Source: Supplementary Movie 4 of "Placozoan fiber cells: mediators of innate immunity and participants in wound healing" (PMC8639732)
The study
The authors use electron and light microscopy, in situ hybridization and microsurgery to ask what fiber cells do in Trichoplax adhaerens, a small flat marine animal with only a few cell types. Fiber cells lie between the upper and lower epithelia and have multiple processes; their function was unclear.

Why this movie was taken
To watch a living fiber cell outside the animal. Untreated animals (Grell strain) were dissociated with trypsin and the cells plated in a coverslip chamber. Single panel: transmitted light (DIC, grey) merged with fluorescein-concanavalin A (green), which stains the fiber cell membrane, detected at the focal plane of the fiber cell body. The paper identifies fiber cells in culture by a large opaque inclusion and processes, and lipophil cells by numerous refractile vesicles. A small round cell, probably a ventral epithelial cell, lies next to the fiber cell. Thin (800 nm) confocal section, 63x objective, one frame every 10 s; clock in min:sec, 00:00 to 37:50. Scale bar 10 µm.

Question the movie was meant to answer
How do a dissociated fiber cell and its processes behave over time, and how, if at all, does it interact with a neighbouring cell?

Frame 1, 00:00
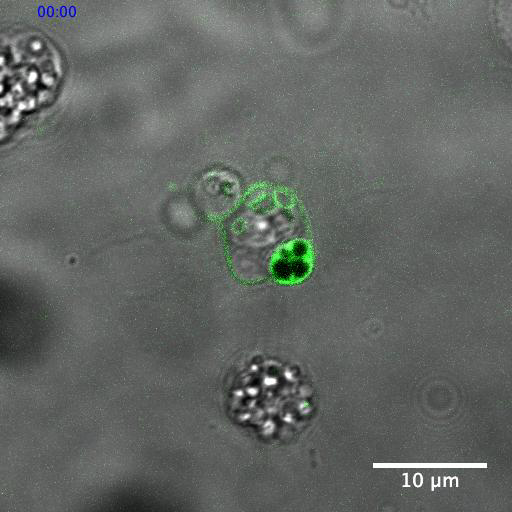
A living fiber cell, freed from its place between the two epithelia of Trichoplax, sits here beside a much smaller round cell, probably ventral epithelial. In the animal, fiber cells send branching processes among other cells. Contraction, communication and phagocytosis have all been proposed as their roles, so isolation tests what the cell does on its own and whether it merely touches a neighbour or acts on it.

Concanavalin A binds mannose-rich glycans and outlines the fiber cell's surface. It also rings several vesicles near the small cell and fills the matrix of the large inclusion, leaving round unstained bodies within. Because the lectin should not cross an intact membrane, this internal label suggests that the cell has taken up surface membrane or medium and delivered some to the inclusion, which would fit a phagosome-like compartment; one frame cannot prove it.

The fiber cell is compact, and no long stained process lies in this thin section, though some may run above or below it. It already contacts the small cell, where a short stained edge follows the neighbour's near side, perhaps the start of a process. The neighbour remains round and outside. The separate vesicle-packed cells look like lipophil cells and take almost no label.

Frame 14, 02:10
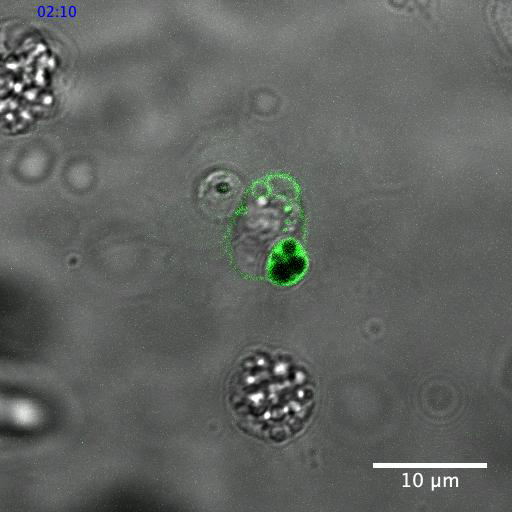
The fiber cell is actively remodelling its surface at the pole beside the small cell, and it already reaches over that neighbour once. The ringed membranes there give way to a narrow peak at about one minute. By 01:20-01:30 a fold rises against the neighbour, and at 01:40 it extends about 3 µm across the small cell's outer side. By 01:50 it has gone from this plane, leaving a detached stained fleck about 4 µm beyond the pole, perhaps part of a process above or below. At 02:10 the pole carries broad rounded lobes. Such quick reshaping fits actin-driven ruffling or pressure-driven blebbing; actin is not labelled, so this is a guess. Because the loops now join the outer membrane, some of the rings I called vesicles may be surface folds cut in cross-section, which weakens them as evidence of uptake.

Small stained spots now lie between this pole and the inclusion, perhaps endocytic vesicles, though no delivery is visible. The inclusion stays at the opposite pole; its unstained bodies shift only slightly, probably by rotation.

The small cell remains round and outside: the first reach was released within 10-20 s, so contact has not become capture.

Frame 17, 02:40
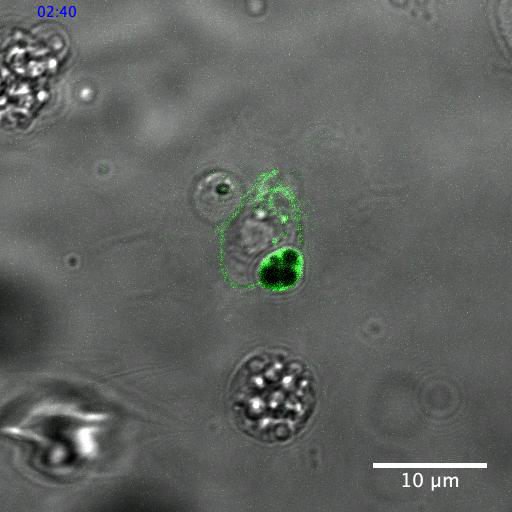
The fiber cell sends out a longer process from the same pole and loses it again almost at once, so this pole keeps probing after its brief reach over the neighbour. A thin, faintly stained thread runs to a small stained tip about 6-7 µm beyond the lobes at 02:20 and is gone by 02:30. By 02:40 a shorter, thicker fold slants past the neighbour's near side without curving around it. Actin-based extension and retraction would suit this pace, but a flexible process could also swing out of the thin section.

The pole narrows as the fold appears and the cell body shifts by less than 1 µm, carrying the inclusion with it, perhaps through uneven pull on its attachments or stirring by the object moving nearby. The stained spots remain between pole and inclusion, with no fusion visible.

The small cell stays round, intact and outside. The process passes close to it, but neither grip nor engulfment is evident.

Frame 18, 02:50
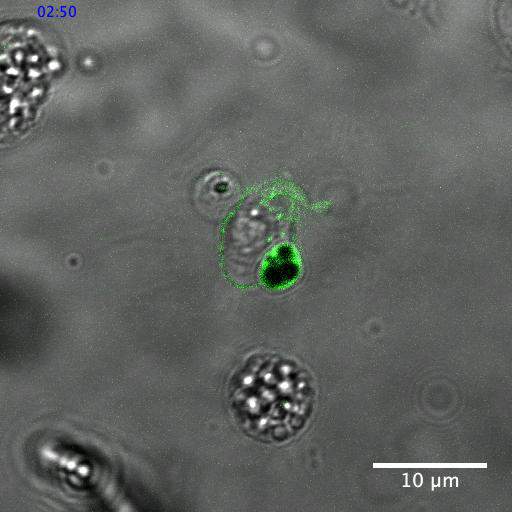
The fiber cell redirects its probing within 10 s. The slanting fold beside the small cell is gone, and a short process about 2-3 µm long now projects from the opposite flank of the same pole, into open medium. The pole between them has rounded into a broad, stained cap. One flexible fold may have swung across, or one projection may have retracted while another extended; at this interval the two look alike. Either way, the process points away from the neighbour, which argues against a steady, targeted reach and favours undirected exploration, perhaps driven by actin turnover.

The unstained bodies in the inclusion appear regrouped, most simply because it rolled or tilted through the thin section; nothing shows fusion or digestion. The large object nearby has also turned and shifted, so stirring of the medium could have helped bend the process.

The small cell stays round, intact and outside, still close against the fiber cell's flank but not embraced.

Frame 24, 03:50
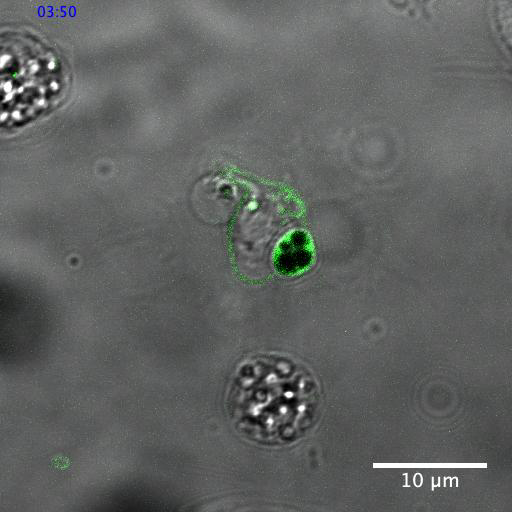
The fiber cell returns to its neighbour and now works over it repeatedly. By 03:00 a fold lies along the small cell's near side, and at 03:10 a thin process reaches over it and down its far side. At 03:20 only a stained piece on the far side remains in plane, probably still joined to the fiber cell above or below the section. The stain fades at 03:30, caps the neighbour again at 03:40, and by 03:50 belongs to a broad-based process tapering onto the small cell's outer side.

This repeated return, after the single brief reach at 01:40, weakens my earlier reading of undirected exploration; contact may stabilise the process, perhaps through adhesion and local actin assembly. The arc resembles an early phagocytic cup, but a flexible process sweeping across would look similar.

The fiber cell's inclusion, and the body with it, has moved nearly 2 µm, while the small cell has moved only about half a micrometre. Pull through the process could do this, as could simple tilting. The small cell looks blurrier, probably displaced in depth, but remains outside and is not enclosed in this plane.

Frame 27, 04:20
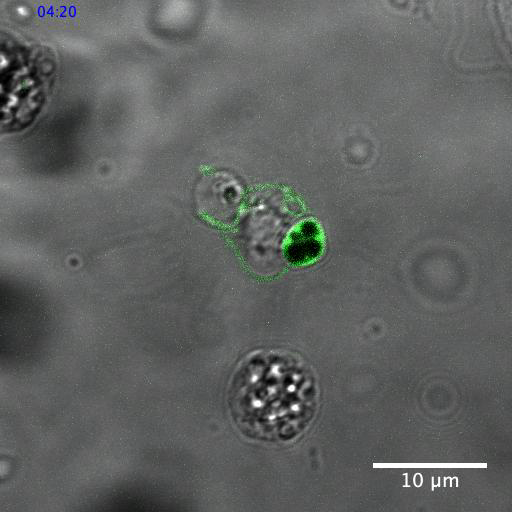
The fiber cell now embraces its neighbour from two sides, the closest it has come to a phagocytic cup. At 04:00 the process arches closely over the small cell and onto its far shoulder. By 04:10 only a stub of this arm remains in plane, while a short second process emerges along the opposite flank. By 04:20 that process has lengthened to about 3.5 µm against the neighbour's surface, and a separate stained piece lies near where the first arm had reached.

Staining on both sides at once makes my single sweeping process less likely. Either two processes grip the cell, or one curved sheet is cut twice by the thin section. Following the contour so closely suggests adhesion guiding actin-driven extension, as in phagocytic cups elsewhere, but neither is labelled here.

The fiber cell's tapered pole has rounded up, perhaps as membrane was redeployed. The small cell remains intact and its far side uncovered, so this is embrace, not yet engulfment.

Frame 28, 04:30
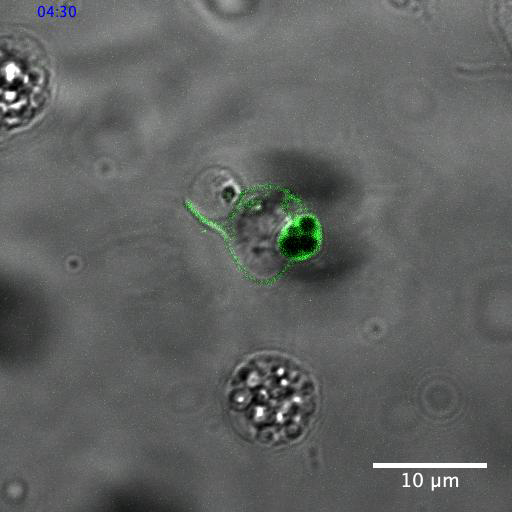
The fiber cell keeps one arm on its neighbour and extends it, while the other side of the embrace disappears from this plane. The process along the small cell's flank grows from about 3.5 to 4.5 µm in 10 s. This pace of roughly 0.1 µm/s is within the range for actin-driven protrusion in other cells, though more of an already formed process tilting into the thin section would look the same. It joins the fiber cell's outline without a break and runs almost straight, following the neighbour's edge only loosely, so the case for a tightly adhering cup is weaker than I suggested.

The stained piece on the far shoulder has gone, which fits a mobile process or sheet moving out of plane as well as retraction.

Both cells and the inclusion shift by about half a micrometre or less, perhaps nudged by the out-of-focus object now beside them. The small cell remains round, intact and largely uncovered: held at most, not engulfed.

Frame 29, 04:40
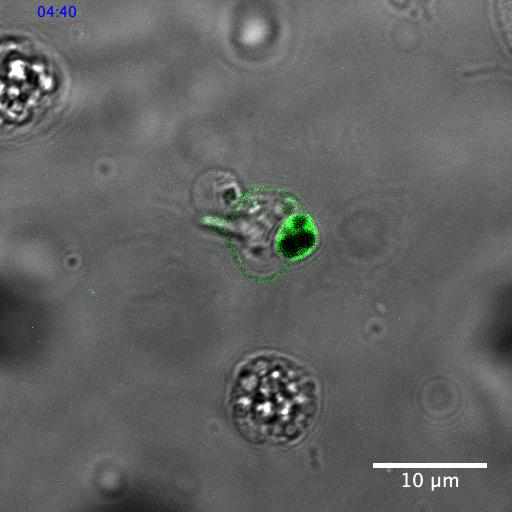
The fiber cell gives up most of the arm it had just extended along its neighbour, so the embrace is still exploratory. In 10 s the process goes from a thin strand of about 4.5 µm to a blunt stub of about 2.5 µm, roughly twice as thick, angled away from the small cell's edge. Shortening with thickening fits retraction, perhaps by actin disassembly or myosin-driven pull (neither is labelled). A flattened process tilting through the thin section could look much the same. The stub's strong relief in transmitted light continues as a dark band into the cell body, perhaps a fold or the process's base running above or below this plane.

The small cell barely moves and stays against the fiber cell's flank as the arm withdraws, so this arm was neither pulling it nor its only attachment. That further weakens the phagocytic-cup reading. The neighbour remains round and outside. The inclusion shifts only slightly.

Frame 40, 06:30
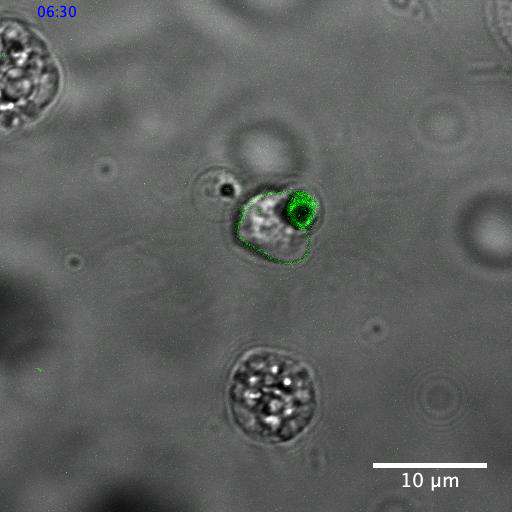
The fiber cell withdraws its processes from this plane in stages and loses visible contact with its neighbour, so the earlier embrace was reversible. The stub beside the small cell is gone by 04:50. At 05:10 a thin process about 2 µm long reappears along the same side of the neighbour, shrinks to a point at 05:20 and disappears. From 05:50 a narrow gap separates the two cells. Faint stained flecks beside the neighbour at 05:30 and 06:10 suggest that a process still lies just above or below the section. The small cell stays nearly in place, round and intact, which weakens the phagocytic-cup reading further.

The fiber cell also appears to roll. The inclusion moves about 2 µm, mostly between 05:20 and 05:40, and now shows one unstained body instead of two. Released adhesion with cortical tension could round and turn the cell. A compact stained spot near the contact pole at 05:00-05:20 becomes a diffuse patch, then disappears by 06:10; it might be retrieved process membrane or a folded base, and no delivery to the inclusion is visible.

The cell outline is smoother and smaller, but tilt or focus drift could explain that without true contraction.

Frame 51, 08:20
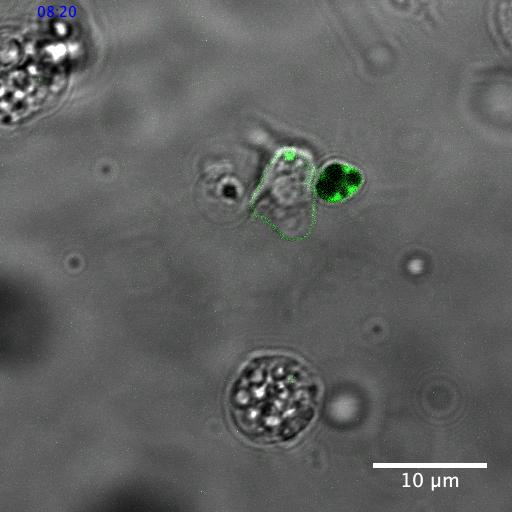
The fiber cell resumes probing and changes shape, so its withdrawal was only a pause. At 07:00 a thin pointed process about 2.5 µm long slips along the neighbour's flank. By 07:10 a curled lobe swells from the same corner of the cell, and at 07:20 a ragged process about 3 µm long extends past that neighbour. By 07:40 it has folded back or left the plane, though a refractile fringe lies against the small cell again at 07:50. The body then elongates to about 8 µm and narrows at the far pole, where a stained spot appears, perhaps gathered or folded membrane. A refractile strand beside that pole may be another process, mostly out of focus. Cortical contraction or uneven adhesion could drive this, but rolling surely contributes.

The inclusion swings about 4 µm and now bulges from the flank, with a stained boundary between it and the body. It may lie in a thin pocket or even at the surface, which weakens my inference that its label required uptake. Its several unstained bodies suggest rotation, not digestion.

The small cell stays put and is not enclosed; a corner of the fiber cell again lies very close to it.

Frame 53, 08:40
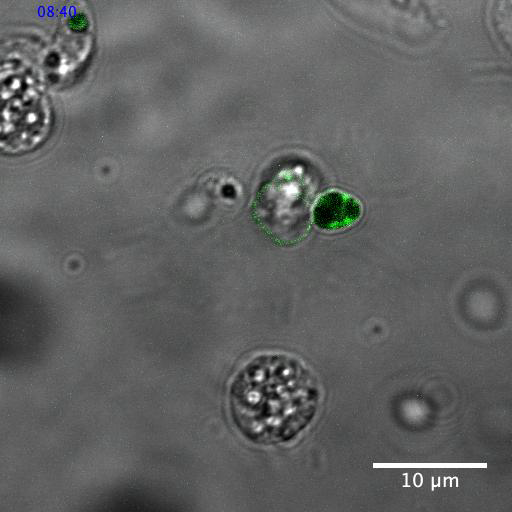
The fiber cell gives up its elongated shape and rounds, mostly in the last 10 s. Its stained outline shortens from about 8 to 6 µm, and the corner near the small cell smooths away by 08:30, leaving a narrow gap. Cortical contraction after loss of an attachment could do this. However, the far pole is now dark and refractile and extends beyond the stained outline, so it has probably tilted out of the thin section; the loss of length is at least partly a tilt.

The refractile strand at that pole looks longer at 08:30, then vanishes, either retracted or carried out of plane with the pole. The stained spot there fades to a diffuse patch.

The inclusion slides about 2.5 µm along the flank yet stays attached and pear-shaped, consistent with a thin pocket turning with the cell.

The small cell stays in place, outside and unengulfed; a blurred body beside it cannot be identified. Near a vesicle-packed cell, another cell with a small concanavalin A-stained body has come into view, perhaps a second fiber cell.

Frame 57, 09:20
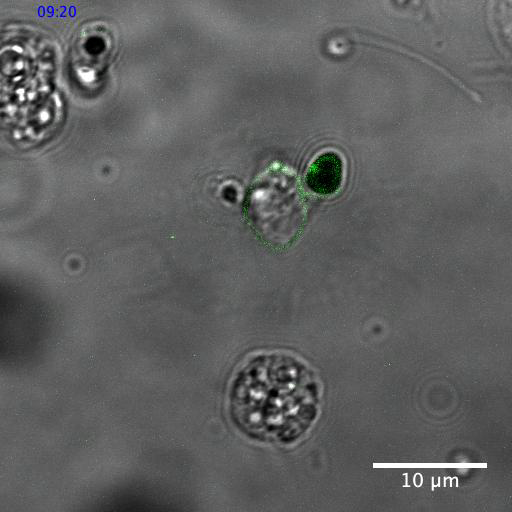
The fiber cell tips back into plane and swings its inclusion toward the far pole. The pole's stained outline has closed again by 09:00, and the section lengthens from about 6.5 to 7.5 µm, so much of the earlier rounding was tilt rather than contraction. The inclusion travels about 3 µm, most of it between 08:50 and 09:10. Release of a process or uneven cortical tension could turn the cell, as could stirring.

By 09:20 the stained cell membrane runs from the flank beneath the inclusion, leaving a small space between them. This favours a membrane-covered pocket over a particle stuck outside, so it partly restores the case for uptake. The inclusion's dimmer matrix and merged unstained bodies probably reflect rotation through the section, not digestion.

The far pole, where the stained spot lies, sharpens into a low peak with a fold beneath, perhaps a protrusion starting. The fiber cell also shifts under 1 µm and meets, or nearly meets, the small cell, which stays round, in place and outside. No process embraces it.

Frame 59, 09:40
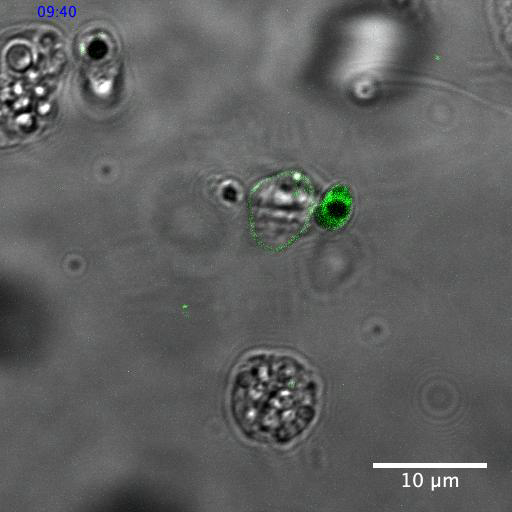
The fiber cell rolls again, swinging its inclusion back from the far pole. The inclusion moves about 3 µm down the flank, faster in the second 10 s, while the stained spot at the pole travels about 2 µm in the same rotational direction, so the cell body turned too. Uneven cortical tension or passive stirring could drive this.

Concanavalin A now fills a bright matrix around a single unstained body. Regaining that signal within 20 s supports rotation or refocusing, rather than digestion, as the cause of the earlier dimming. By 09:40 only a narrow stained junction links inclusion and cell in this plane. A pocket on a flexible neck would fit, but no complete membrane around it is evident, so uptake remains unproven.

The low peak I took for a possible protrusion flattens without extending. A gap of about half a micrometre separates the fiber cell from its small neighbour, which stays put, intact and unengulfed.

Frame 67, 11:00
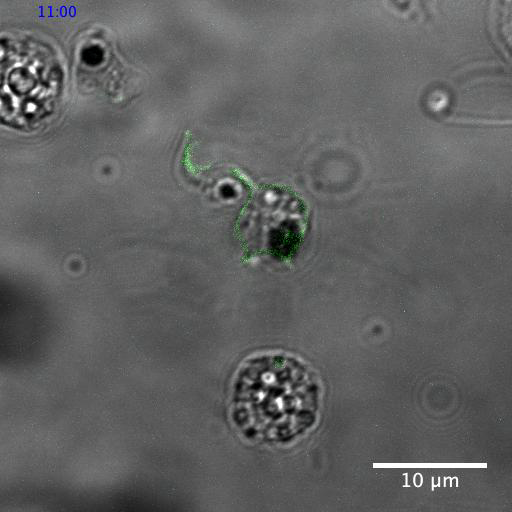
The fiber cell sends long processes out again from the pole beside its neighbour, reaching about as far as its early thread at 02:20. One arches over the small cell at 10:20, hooks away at 10:30 and is a short rod at 10:50. By 11:00 a stub beside the neighbour and a curved piece beyond it place the farthest stain about 7 µm from the body. They are probably one process leaving the section between them, though no join is visible. A blurred strand above the cell at 10:10 suggests that some of this is swinging into plane rather than growth. Bending this fast suggests a flexible, perhaps actin-driven arm. The neighbour barely moves and is not enclosed.

The inclusion rotates down the flank and now lies within the stained outline. This strengthens the case that it is internal, against my suggestion of a surface particle, although overlap in depth remains possible. Its label nearly vanishes at 10:30 and partly returns, fitting movement through focus rather than digestion.

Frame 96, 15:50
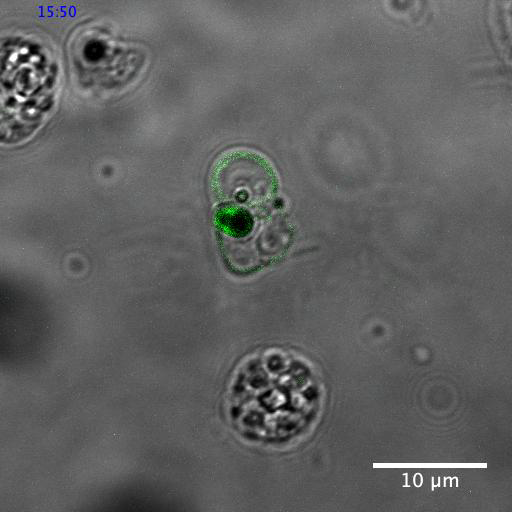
The fiber cell now engulfs its neighbour, at least in this plane, so I was wrong to play down the phagocytic-cup reading. A process arches over the small cell at 11:20, stained arms flank it on both sides at 11:30, and at 12:00 concanavalin A rings it completely, including the side facing the fiber cell. The ring opens briefly at 12:10, sends a free tail from its margin at 12:20, then covers the outer side to 15:50. Wrapping thus takes under a minute from 11:10; macrophage Fc-receptor cups are reported to form in 2-3 minutes (PMC7948798). The small cell's own surface took almost no label before, so the inner ring is most simply fiber cell membrane lining a pocket. Inner and outer contours separate at 13:00-13:30, as expected of a sheet with two membranes. Sealing above and below remains unproven.

The small cell's dark granule persists, with no clear lysis; its weaker contrast at 15:50 may be defocus. The pair turns by about 65-70°, mostly after 15:00, indicating firm attachment, while a thin strand projects from the opposite end at 15:30-15:50. The inclusion ends at the junction, strongly labelled, probably because it rotated into focus rather than received new cargo.

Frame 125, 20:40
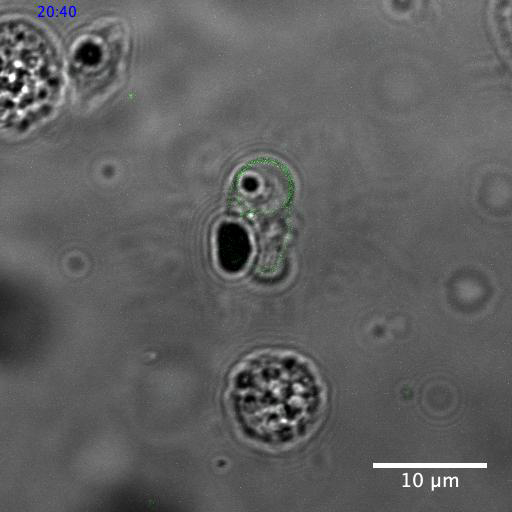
The fiber cell keeps its neighbour wrapped for the whole interval, making more than eight minutes of cover in this plane, so this is stable capture. The rim hugs the small cell and looks thinner by 20:40. A fainter stained line still closes the ring on the side facing the body, as expected of pocket lining, with first one bright spot and later several along it. These may be folded membrane or small vesicles where the sheet joins the body, perhaps as the enclosure seals, though sealing above and below is still unseen.

The captured cell keeps its size, about 5 µm across, with no lysis or breakdown evident. Its granule jumps about 2.5 µm away from the junction between 17:30 and 18:10, probably because the cell rolled inside its wrapping or the pair turned; its darkening may be focus.

The inclusion loses nearly all label by 16:40, before it swings lengthwise at about 17:00-18:00, then bulges dark from the flank. Because the loss precedes most of the turn, a change in depth explains it better than rotation, and neither requires digestion. The remaining body narrows, perhaps tilted or supplying membrane to the wrap.

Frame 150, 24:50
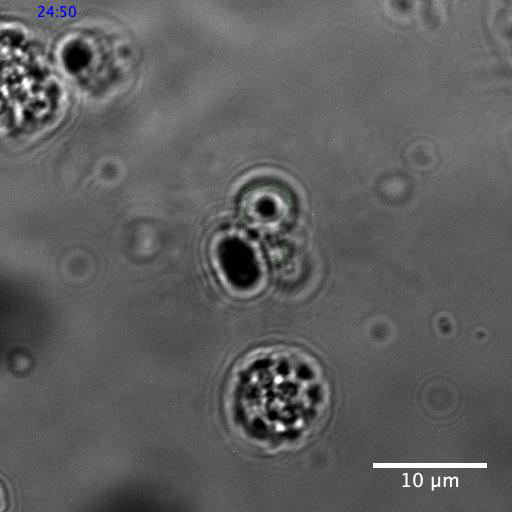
The fiber cell keeps its captured neighbour wrapped, now for more than 12 minutes, with concanavalin A tracing the rim until 24:40. From 21:20 the rim also runs as a nearly straight sheet from near the inclusion to the captured cell's outer side, so the two cells share one tapering outline. Over the same period the stained line between captured cell and body fades more than the outer rim and is almost gone by 24:00. If that line was pocket lining, its membrane may have been retrieved, perhaps into the stained spot at the junction, or the pocket may have sealed and acidified, since acid dims fluorescein. Both are guesses, and tilt could contribute.

The captured cell's granule moves about 2 µm closer to the inclusion between 22:40 and 24:10, then largely back by 24:50. That reversal favours rolling or tilting over steady drawing-in. The faint rim and ringed contrast at 24:50 fit a focus shift; neither shows unwrapping or digestion. The dark inclusion stays separate, with no fusion seen.

At 24:20 a stained process more than 2 µm long shows beside the inclusion, so the cell may still probe. The possible second fiber cell repeatedly changes shape around its own opaque inclusion, without visible capture.

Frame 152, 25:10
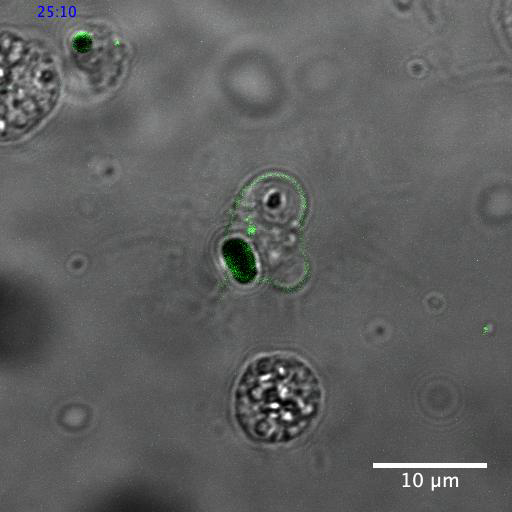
The fiber cell still holds its neighbour under one continuous surface, so the faint rim at 24:50 was a focus effect, not unwrapping. As the section sharpens, concanavalin A traces an outline over the captured cell, down both sides and around the fiber cell's opposite lobe. That makes about 13 minutes of cover in this plane. No continuous stained line separates the two cells now, although one did soon after capture. A pocket lined by labelled fiber cell membrane should show such a line, so its absence after refocusing suggests that the lining has lost its signal or been remodelled; a tilted section remains possible. Sealing above and below is unseen. The captured cell and its granule look intact, and the stained junction spot is back.

The inclusion regains label by 25:10, just as the possible second fiber cell's inclusion does, so refocusing explains this better than new cargo.

At 25:00 a thin process projects about 3 µm from the flank beside the inclusion, where one showed at 24:20, and only a faint stub remains at 25:10, retracted or out of plane. The fiber cell may therefore still probe while holding its catch. A process arising there also suggests that its membrane covers the inclusion.

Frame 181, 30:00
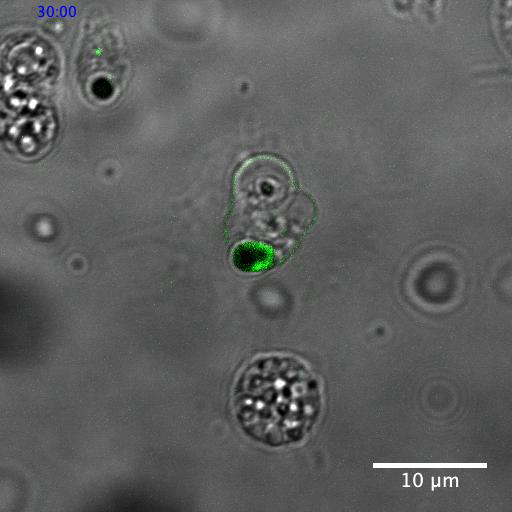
The fiber cell keeps its catch for nearly 18 minutes and reshapes the rest of its body around it. Concanavalin A still traces one outer surface over the captured cell and down both flanks, while a clear, rounded lobe travels about 5 µm up one flank from the opposite end, mostly by 26:50. It turns farther than the inclusion, so rigid rotation of the pair cannot explain all of it. Cortical flow or a bleb travelling around the cell would fit, as in some dissociated embryonic cells, but tilt may contribute. A branched stained process beside the inclusion at 25:20 and short strands on the flank opposite the lobe at 27:10 suggest that probing continues.

The inclusion swings to the end opposite the catch, turning crosswise mainly between 28:00 and 28:20 and finishing by 29:00. Its matrix brightens with the turn, while the second fiber cell's inclusion does not, so reorientation explains it better than focus. The junction spots fade after 26:50 and are gone by 29:10, dispersed or out of plane; no delivery is visible.

The captured cell keeps its size and granule, so there is still no sign of digestion. The possible second fiber cell elongates and its inclusion shifts about 4 µm, without visible capture.

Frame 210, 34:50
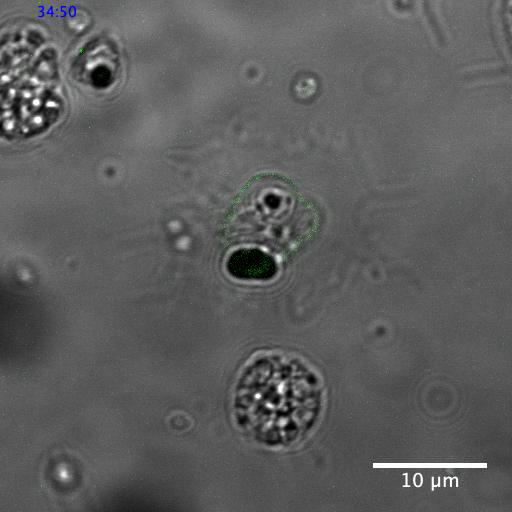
The fiber cell still holds its neighbour after more than 22 minutes and probably explores with other processes meanwhile. Blurred, wavy strands surround it from 30:50 onward. At 32:20 one curves about 8 µm past the inclusion to a small stained tip, and a short strand projects from the clear lobe; neither remains in focus by 33:10. These look like fiber cell processes above or below this section, perhaps on the coverslip, though their joins to the body are unseen.

Catch and inclusion shift together by more than 1 µm after 33:50, keeping almost the same spacing, so the pair moves as one body rather than drawing the catch inward. The notch between rim and lobe becomes shallower, which tilt could explain. The granule stays about 6 µm from the inclusion, with no fusion or breakdown evident.

The inclusion turns by about 25° by 31:00 but loses most of its label afterwards, by 32:00, at a nearly steady angle. The second fiber cell's inclusion does not dim with it, so a change in this inclusion's own depth is likelier than a shift of the whole focal plane. The possible second fiber cell shortens and presses close to the vesicle-packed cell, without visible capture.

